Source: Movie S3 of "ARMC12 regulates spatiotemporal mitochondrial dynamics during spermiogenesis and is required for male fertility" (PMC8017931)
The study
The authors use CRISPR/Cas9 to make mice with mutations in Armc12, a testis-enriched gene, and examine their sperm and fertility. One line carries an 8-bp deletion (indel); a second carries a large deletion (LD) of 8,015 bp, removing amino acids 11 to 340 of the protein.

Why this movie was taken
It belongs to the description of the LD line. It shows live spermatozoa from an Armc12 LD/wt mouse (heterozygous: one deleted and one wild-type copy), as printed in the frames; heterozygous or wild-type mice serve as controls in this study. A companion movie shows sperm from LD/LD mice. Sperm came from the cauda epididymis; the methods say that movies of control and mutant sperm were recorded after 30 min in TYH medium, which can induce capacitation. Single panel, greyscale, bright sperm on a dark background; no fluorescent marker is stated for this movie. Frame interval, playback speed and scale are not given.

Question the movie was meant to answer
How do spermatozoa from a mouse with one deleted copy of Armc12 look and move?

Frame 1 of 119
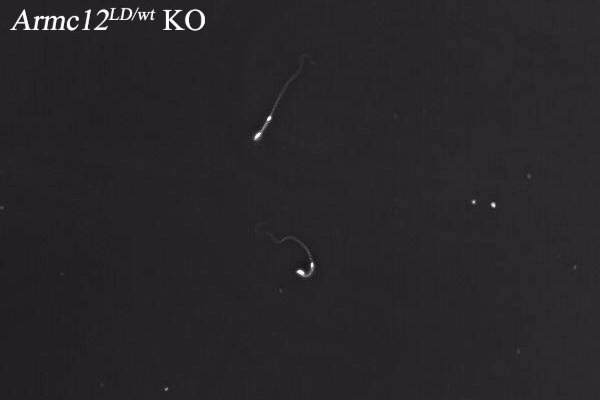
These are two mature mouse spermatozoa, each a swimming cell reduced to a head carrying condensed DNA and a long flagellum. Inside the flagellum, dynein motors slide the axoneme's microtubule doublets, and alternating activity on opposite sides sends bends toward the tip. Around its first part, the midpiece, mitochondria are wrapped in a helical sheath; the longer principal piece has a fibrous sheath with glycolytic enzymes that supply much of the ATP for beating. In other work, ARMC12 helps mitochondria line up and stick together as this sheath forms in spermatids. The movie asks whether one intact copy leaves sperm with normal form and movement, as a control for LD/LD sperm.

Both cells look complete, with a brightly scattering head, a brighter midpiece and a fainter tapering tail. Each carries a compact bright body about a fifth of the way along the cell, near the expected midpiece end; it is probably a cytoplasmic droplet, leftover cytoplasm that shifts there during epididymal transit. One midpiece is nearly straight, whereas the other curves into a hook, with further bends along its tail. That fits an active beat, but a single frame cannot exclude a fixed bend, show capacitation, or resolve the mitochondrial sheath.

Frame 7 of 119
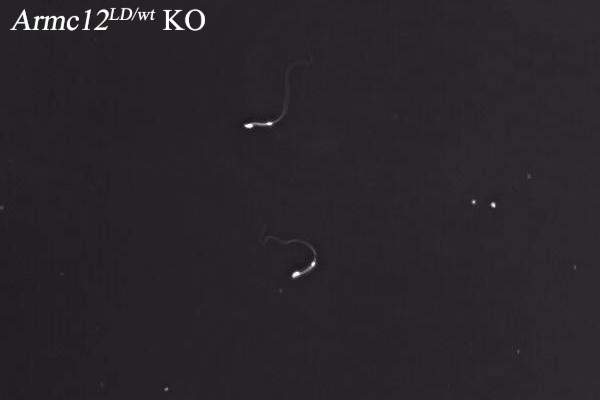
Both spermatozoa are actively beating, and their midpieces bend and straighten, which rules out the fixed bend left open earlier. In the upper cell, the straight midpiece curves and swings the head sideways. It then nearly straightens again as the curvature moves past the bright body into the principal piece, while an opposite bend develops farther along the tail. The lower cell's hooked midpiece holds its shape at first, then opens, as a bend in its outer tail travels toward the tip.

This base-to-tip travel fits dynein activity switching between opposite sides of the axoneme as sliding spreads along it. It also shows that the midpiece is flexible; in other work, sperm lacking sperm calcineurin have a rigid one.

The bright bodies keep their place on each flagellum, consistent with attached droplets. They hardly travel, so the heads' movement is mostly swinging. The interval probably covers less than a full beat cycle, too short to judge forward swimming.

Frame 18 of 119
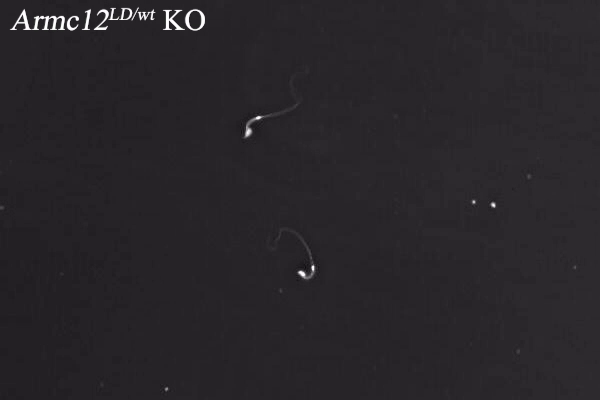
Each sperm is starting a new bend in its midpiece before the older one has left the tail. In the upper cell, the straight midpiece curls until the head points partly back, then starts to open. Meanwhile the opposite bend just past the bright body moves along the principal piece. Such paired opposite bends are expected when dynein activity alternates between the two sides of the axoneme.

The lower cell's midpiece first straightens, then closes into a tight hook on the same side as before, so its beat looks asymmetric. Having hooked, opened and hooked again since the movie began, this cell has probably completed about one beat cycle. Deep, one-sided midpiece bends resemble hyperactivation, which in other work depends on calcium entry through CatSper, but two cells and one cycle cannot establish it.

Both bright bodies remain attached. The lower one lies almost where it was at the previous hook, so that beat produced hardly any travel; loose surface attachment, which mouse sperm often show in other work (PMC4354980), could contribute. The upper one has shifted by about half a midpiece length, partly through curling.

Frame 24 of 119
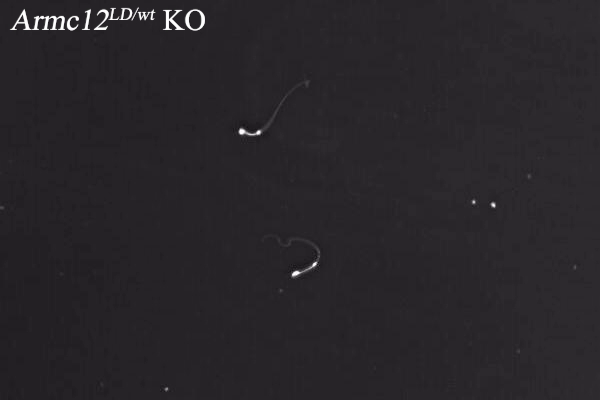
The upper sperm's midpiece has reversed its curvature: the earlier bend unwinds, the midpiece passes through nearly straight, then bows the opposite way and swings the head back. The older bend meanwhile runs out toward the tail tip. This is probably the reverse half of the beat, with dyneins on the opposing side of the axoneme taking over. The head also changes from broad and flattened to compact, so the cell may be rolling or tilting, which could contribute to the apparent reversal.

The lower sperm holds its hook for about half the interval, then opens quickly to a nearly straight midpiece as the curvature passes the bright body into the principal piece and smaller bends continue toward the tip. Its midpiece straightens without clearly reversing, which strengthens the evidence for a one-sided beat in this cell.

Both midpieces remain flexible and bends still reach the far tail, but the cells make little net progress.

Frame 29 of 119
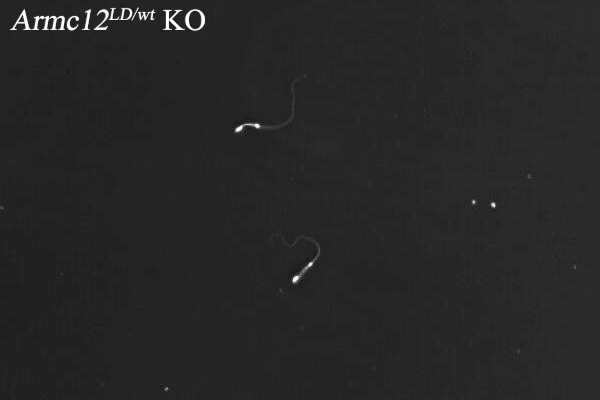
The upper sperm's midpiece switches sides again, so this cell beats in both directions. The earlier bow flattens, then an opposite bend forms first beside the head while the old curvature persists near the bright body. The new bend soon arches through the whole midpiece and tips the head over as the old bend moves into the principal piece. This near-head start is probably dyneins on the opposing side engaging at the axoneme's base, with their activity spreading tailward. The head elongates again during the switch, so rolling could still contribute.

The lower sperm only opens further: its midpiece stays nearly straight and swings round while the strong bend persists in the proximal principal piece. Farther out, one small bend runs to the tip and another deepens behind it in mid-tail. The principal piece therefore bends both ways even though its midpiece does not clearly reverse, which places the asymmetry mainly near the head. Neither cell advances appreciably.

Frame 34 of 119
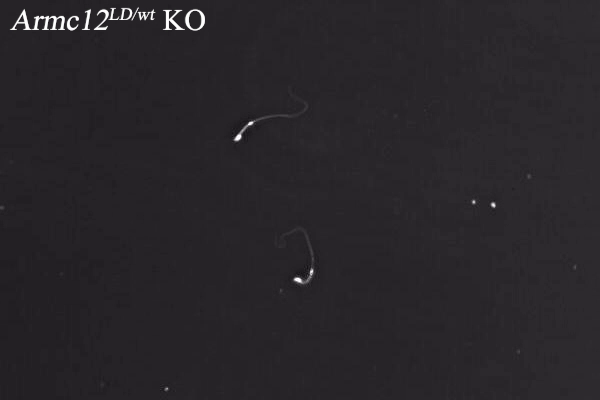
The lower sperm begins another beat on the same side: its straight midpiece curves early in the interval and tightens into a hook, turning the head inward. The previous bend has moved out along the principal piece, leaving a straighter stretch behind it. Both bends curve the same way, with no clear reverse bend between them, so the asymmetry includes the proximal principal piece; an opposite bend appears only farther out and runs toward the tip. Probably dynein activity on one side dominates near the base. This is at least the third hook seen, at roughly similar spacing, so the beat looks rhythmic rather than a single flick.

The upper sperm passes its midpiece arch into the proximal principal piece, and its midpiece nearly straightens. The older, opposite bend moves outward and sharpens, perhaps because the thinner distal flagellum is more flexible. Both cells sustain wave propagation. Measured at matching bend phases, the upper cell has gained about half a midpiece length on its previous beat and the lower cell less than a third, so the beats are beginning to yield some forward travel.

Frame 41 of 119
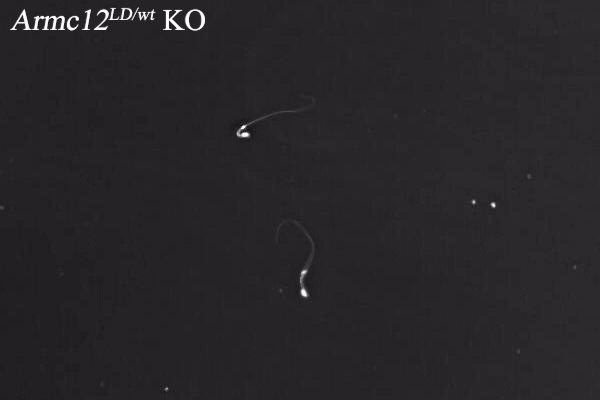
The lower sperm's midpiece now reverses, though weakly, which corrects my earlier reading that it bends to one side only. It holds its hook for about half the interval, opens rapidly through straight, then bows slightly the other way as the old curvature passes the bright body into the principal piece. Dyneins on both sides therefore probably act near the base, one producing a much deeper bend. In the outer tail, a sharp opposite bend runs off the tip, leaving one broad curve.

The upper sperm instead curls its midpiece steadily until the head folds back toward the tail. This hook turns the same way as the curvature already entering the principal piece, with no clear reverse bend between them, so this cell's beat is not strictly alternating either. Its outer bend moves to the tip and fades.

Both sperm keep a flexible midpiece and strong beating, with the bright bodies only slightly displaced.

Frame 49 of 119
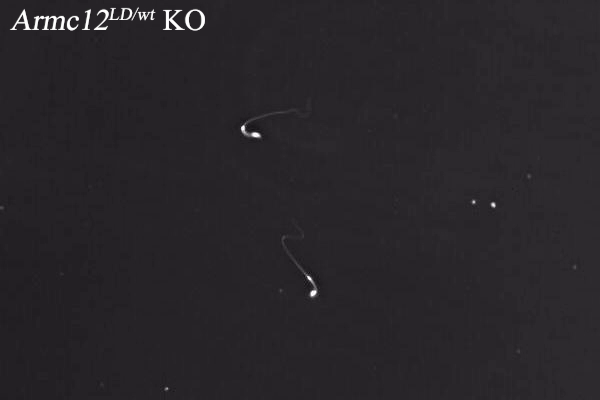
The lower sperm turns its weak reverse midpiece bend into a full travelling wave. The bend leaves the midpiece, passes the bright body and runs into mid-tail, sharpening there as the older opposite bend is compressed toward the tip. The midpiece straightens behind it, then curves again toward its usual hooked side. This beat alternates along the principal piece, unlike the previous one, so my earlier extension of the asymmetry to that region does not hold for every beat. Dyneins on both sides can evidently drive propagating bends, though one side still bends the midpiece more deeply.

The upper sperm holds its tight hook, head folded back, for more than half the interval, then starts to open as the curvature shifts toward the bright body. The lower cell showed the same hold and release earlier. Probably elastic strain builds until active dyneins let go and the opposing set takes over, as geometric-clutch models propose. The upper bright body stays in place during the hold. The lower one lies about half a midpiece length farther headward than at this phase of its previous beat, so that cell is moving forward.

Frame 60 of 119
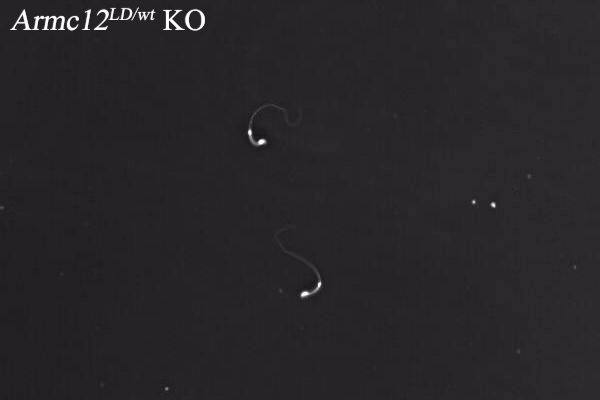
The upper sperm releases its hook and starts another bend on the same side. Its midpiece straightens as curvature passes the bright body and rounds into the proximal principal piece, then curls again, turning the head inward. No clear reverse midpiece bend intervenes, so this beat has become mostly one-sided after its earlier reversals; dyneins on one side probably dominate near the base again. An opposite bend still grows into a tight loop in the outer tail, so that region bends both ways.

The lower sperm tightens its midpiece into another deep hook, holds it, then opens quickly into a broad arc spanning the bright body. This is at least its fourth hook at roughly regular spacing, strengthening the evidence for a rhythm with a repeated hold and fast release, consistent with the strain-triggered switching suggested earlier. While it holds, its outer bend advances little.

The sperm stay out of step, as independently beating cells would. The lower hook forms more than half a midpiece length ahead of the previous one, so its beat is propelling it, whereas the upper bright body shifts by only about a third of a midpiece.

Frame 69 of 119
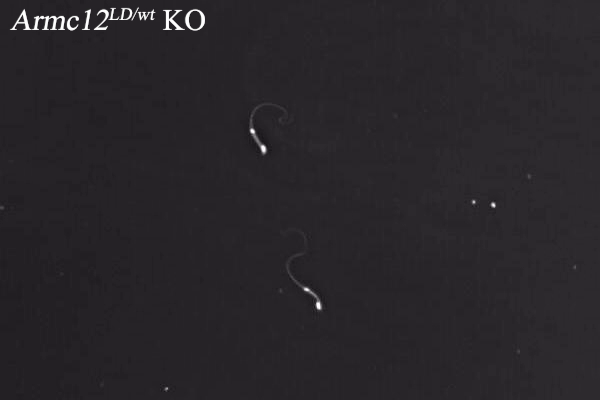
The lower sperm again follows its hook with a full reverse wave, so both dynein sets drive propagating bends in more than one beat. Its midpiece straightens within a few frames and swings its head to the other side, bowing slightly backward as an opposite bend appears around the bright body. This bend then deepens in the proximal principal piece and pushes the older curve outward, leaving the flagellum S-shaped. By the end, a new hook-side bend begins beside the head. The reversal stays shallow in the midpiece, about a quarter as deep as the hook, and grows beyond it. Passive stiffness would resist both directions, and this midpiece folds deeply one way, so unequal dynein forces or a built-in curvature are more likely causes.

The upper sperm tightens and holds its hook, then opens to a nearly straight midpiece in about four frames, only a little faster than it curled, leaving a broad arc in its principal piece. It has not clearly reversed. Its bright body barely shifts, whereas the lower one lies about two-thirds of a midpiece length ahead of its place at the previous reversal, so the lower cell is swimming forward.

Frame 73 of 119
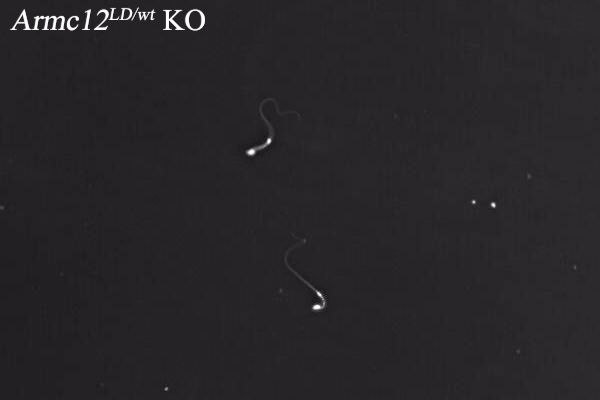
The upper sperm returns to a two-sided beat, so the mostly one-sided pattern I described earlier was temporary in this cell. Its nearly straight midpiece bows opposite to its usual hook and swings the head across within a few frames. The new bend then reaches the bright body and proximal principal piece, while the older arc ahead of it narrows into a loop farther out. Probably the opposing dyneins have now built enough sliding near the base to launch a reverse wave.

The lower sperm continues the hook-side bend that began beside its head, tightening it until the head turns back. Its reverse bend moves into mid-tail, leaving a straight proximal principal piece, and the old outer bend is squeezed into a sharp kink near the tip. At least a fifth hook supports the rhythm.

Both bright bodies shift noticeably in step with midpiece bending, so most of this is probably beat recoil. The lower hook nevertheless forms about half a midpiece length ahead of the previous one, so this cell keeps gaining ground from beat to beat.

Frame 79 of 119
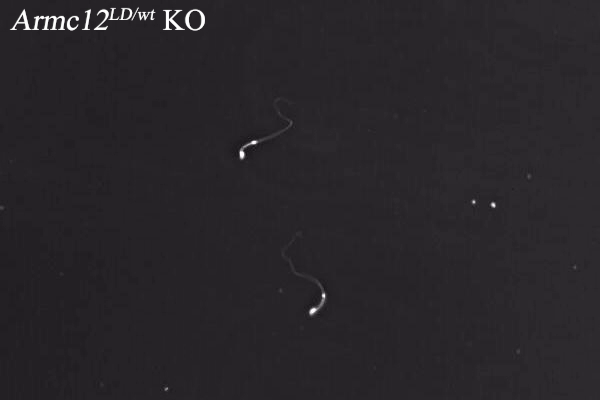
The upper sperm completes its two-sided beat: the reverse bend leaves the bright body for the principal piece, sharpening into a corner in mid-tail, while a new bend on the usual hook side starts beside the head. The midpiece passes through straight within a few frames, then its head end curves and tips the head over. As in the earlier switch, the new bend begins near the head before the older one has left the tail. This probably reflects the first dynein set re-engaging at the axoneme's base.

The lower sperm holds its tight hook for most of the interval, then opens it quickly over the last frames into an arc spanning the bright body. Its reverse bend creeps outward during the hold and the tip kink fades, so this repeats the slow hold and fast release.

The upper cell's head and bright body shift headward by less than a midpiece length, as the flagellum just behind straightens. This could be recoil or a little thrust, and does not yet show sustained swimming.

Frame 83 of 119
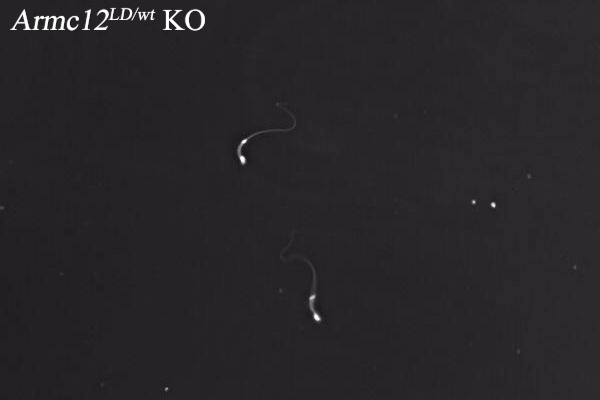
The lower sperm switches sides at its base: within four frames its midpiece passes through straight and bows opposite to its usual hook, swinging the head across. The old curvature clears the bright body into the proximal principal piece, so the flagellum now bends one way before that body and the other way after it. This is at least the third reversal in this cell, and so far its midpiece bends about as far as in the earlier two. The similar depth suggests that the opposing dyneins reach a repeatable limit near the base, well short of the hook on the dominant side. Farther out, the preceding reverse bend moves tailward and sharpens, while the last tip bend runs out.

The upper sperm spreads its new bend from beside the head through the whole midpiece to the bright body, as expected if sliding is recruited tailward. Its mid-tail corner rounds, and the outer loop shrinks toward the tip. Its head and bright body again shift slightly headward, consistent with a little thrust, although the deepening bend could explain it.

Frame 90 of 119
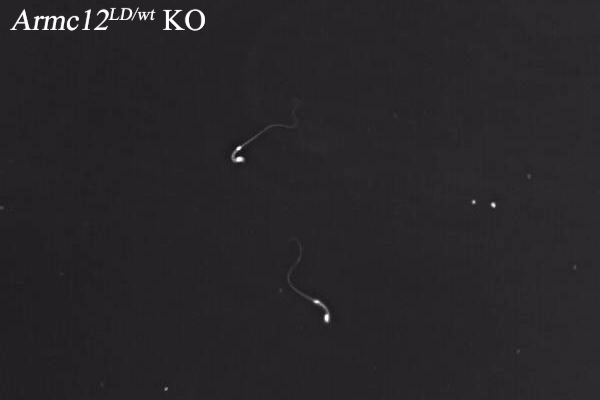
The lower sperm turns its reversal into a strong, complete wave. Its reverse midpiece bend deepens slightly over two frames, carrying the head well to the side, then passes the bright body into the proximal principal piece. The midpiece briefly straightens before a hook-side bend starts beside the head and arches toward the bright body. The older hook-side curve moves into the outer tail, so opposite bends alternate along the flagellum. The midpiece bends little further than in earlier reversals, but this one lasts longer and swings the head clearly farther round. The mitochondrial sheath and outer dense fibres thus allow bending both ways, and the output of the opposing dyneins probably varies between beats.

The upper sperm tightens its midpiece until the head folds back, then nearly holds that hook while the proximal principal piece straightens and its outer bends shift toward the tip. It is probably in the strain-loading phase again.

At matching bend phases, each bright body now lies about three-quarters of a midpiece length ahead of its place one beat earlier, so both cells are swimming headward, beyond what bending recoil explains.

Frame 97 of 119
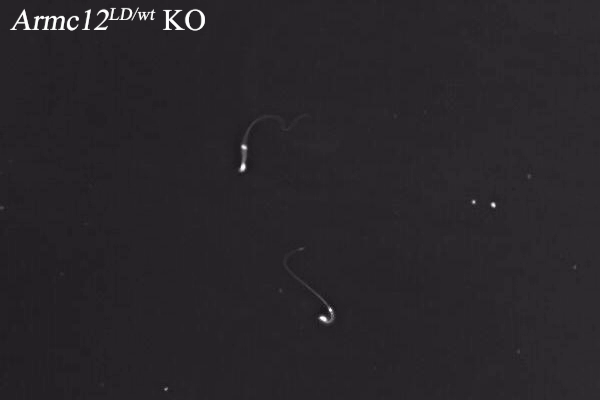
The upper sperm releases its hook quickly: after holding for roughly the first half of the interval, its midpiece opens to nearly straight within about four frames, swinging the head outward. The curvature crosses the bright body and rounds the proximal principal piece, while a small opposite bend sharpens in the outer tail. This again fits elastic strain ending one dynein set's pull, but whether the opposing set will bend the midpiece the other way is not yet clear.

The lower sperm is in the loading phase. Its hook-side arch tightens until the head turns back, at least the sixth such hook, so a preceding reversal does not prevent its usual bend from returning. The reverse wave moves slowly outward, leaving a straight proximal principal piece, and squeezes the older bend into a kink that runs off the tip. Its bright body shifts headward by most of a midpiece length while the head hardly moves, so curling explains the shift within this interval. The hook still forms more than three-quarters of a midpiece length ahead of the previous one, so the cell has also swum forward.

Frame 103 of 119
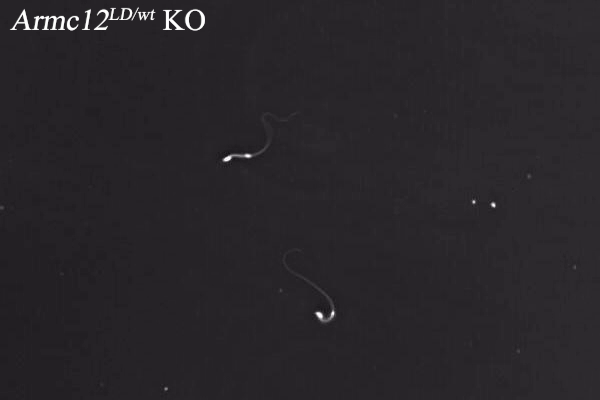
The upper sperm answers the question left open at release: the opposing dyneins do engage, and its midpiece bows opposite to its usual hook within about three frames, swinging the head outward. This bend is passing the bright body into the proximal principal piece by the fifth frame, leaving the midpiece straight, while the old hook-side arc ahead of it narrows into a tight loop in mid-tail. In the last frame the head tips back as a slight hook-side bend appears beside it, probably the first dynein set re-engaging at the base. Two-sided beating therefore recurs in this cell after its one-sided spell, so its waveform varies from beat to beat.

The lower sperm stays in its hold phase. Its hook folds the head a little farther back, while curvature reaches the bright body and starts to enter the previously straight proximal principal piece. The outer reverse bend rounds and hardly advances, so release has at most begun. This cell gains little ground while it holds. The upper bright body lies about a midpiece length ahead of its place at this phase of the previous beat, so that cell is swimming forward.

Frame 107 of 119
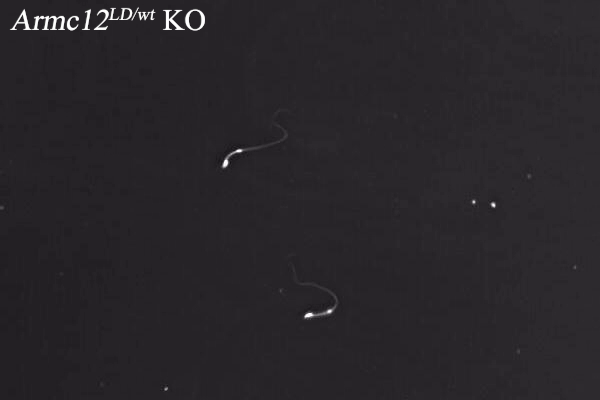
The lower sperm releases its hook: its midpiece opens to nearly straight within four frames, swinging the head outward as the curvature passes the bright body into the proximal principal piece. Its outer reverse bend, almost stalled during the hold, tightens into a corner in mid-tail, probably because the curvature arriving from the base compresses it. This again fits slow loading followed by sudden dynein release. The midpiece has not yet bowed the other way, so engagement of the opposing dyneins cannot be judged.

The upper sperm confirms that its first dynein set has probably re-engaged: the slight bend beside the head deepens and spreads through the midpiece toward the bright body. The proximal principal piece straightens as the preceding reverse bend moves outward and sharpens, and the older loop shrinks toward the tip. Its bright body shifts headward by nearly half a midpiece length while the head mainly tips, so recoil explains this at least as well as thrust.

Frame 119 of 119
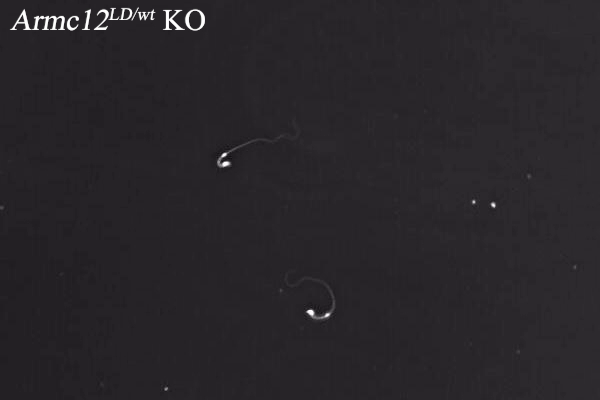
The lower sperm skips its reverse midpiece bend this time. Its midpiece straightens and swings the head slightly farther outward, but then curls back to the usual side, at least its seventh hook. Curvature now runs the same way from the head into the principal piece, with only the outer tail opposed. Probably the opposing dyneins did not overcome the dominant set near the base, so this cell, like the upper one, mixes one-sided and alternating beats.

The upper sperm folds its midpiece into a tight hook over about eight frames, then holds it, probably loading strain again. Its proximal principal piece straightens and small bends crowd toward the tip. The head ends almost where it began the interval, so curling explains much of the bright body's headward shift, but this hook lies about three-quarters of a midpiece length ahead of the previous one.

Both LD/wt cells thus keep a flexible midpiece and vigorous, propagating beats to the end, and each bright body has moved about half a cell length headward since the movie began, so the beats propel them. Two cells cannot establish normal swimming, hyperactivation or mitochondrial sheath structure.

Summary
Each sperm moves by dynein-driven sliding of axonemal microtubules, which sends bends from midpiece to tail tip; mitochondria wrap the midpiece. No frame interval is given, so times are frame numbers (every sixth frame repeats the one before). Both cells beat throughout, out of step. The lower cell forms at least seven midpiece hooks; successive releases are about 16 to 20 frames apart at first and about 27 at the last (near 6, 22, 39, 60, 79 and 106). Its midpiece reverses near 41, 64 and 83–85, to similar depth, but not around 109. The upper cell bends opposite to its usual hook near 4–5, 22–27, 70–73 and 99–101, and beats mostly on one side in between, from about 28 to 69. Hooks usually open faster than they form, probably as strain ends one dynein set's pull. Later hooks are held longer.

Frame-to-frame shifts are mostly bending and recoil, but matching phases show forward swimming. The lower cell hardly moves over its first beat, then usually gains about half to three-quarters of a midpiece length per beat; the upper cell usually gains half to one. Over the whole movie each bright body moves headward by about half a cell length. This argues against lasting attachment, although a loose early hold on the lower cell is possible. Without a time scale the speed cannot be called slow or fast.

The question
Largely answered for these cells. The two Armc12 LD/wt sperm look complete: head, midpiece and long tapering tail are continuous, with a bright body near the midpiece end (frame 1). Their midpieces fold deeply, straighten and bend the other way (41, 71, 84, 97), waves reach the outer tail, and both cells advance head-first. Sperm from the other heterozygous line (−8/wt movie) bend their midpieces in the same way. In the companion LD/LD movie the three sperm in clear view keep an almost unbent midpiece while the tail beyond it beats, though one still advances. One intact copy is thus enough for a flexible midpiece here, and losing both goes with a stiff one. The movies cannot show that LD/wt movement is fully normal: there are few cells, no time or length scale and no wild-type sperm. Capacitation, hyperactivation and mitochondrial alignment cannot be judged.

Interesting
1. Both sperm keep a bright body near the midpiece end. It is probably a cytoplasmic droplet, which in other work migrates from the neck to the annulus (PMC4554921). At least two of the three −8/wt sperm show a similar body, so it is not peculiar to this line. I am confident it is attached and moderately confident of its identity. Phase contrast or electron microscopy, with droplet counts in wild-type, LD/wt and LD/LD sperm, would test this.

2. Each cell mixes one-sided and alternating beats, and its later beats tend to be longer with longer-held hooks. Calcium-dependent changes in dynein balance could cause this, as when sperm become hyperactivated, but so could rolling, which in free mouse sperm follows the beat (PMC4354980). I am confident of the varying shapes and unsure of the cause. High-speed three-dimensional tracking with calcium imaging, with and without CatSper inhibition, would separate these.

3. Midpiece hooks usually form over about 5 to 12 frames, hold, then open in about 3 to 5, as geometric-clutch models would allow; the upper cell's release near 48–54 was slower. The pattern recurs in both cells, though the mechanism is a guess. Curvature tracking at a known frame rate while varying medium viscosity, or ATP in demembranated sperm, would test whether release follows a curvature threshold. Because LD/LD midpieces hardly bend, measuring their stiffness would show whether the sheath itself prevents hooks.

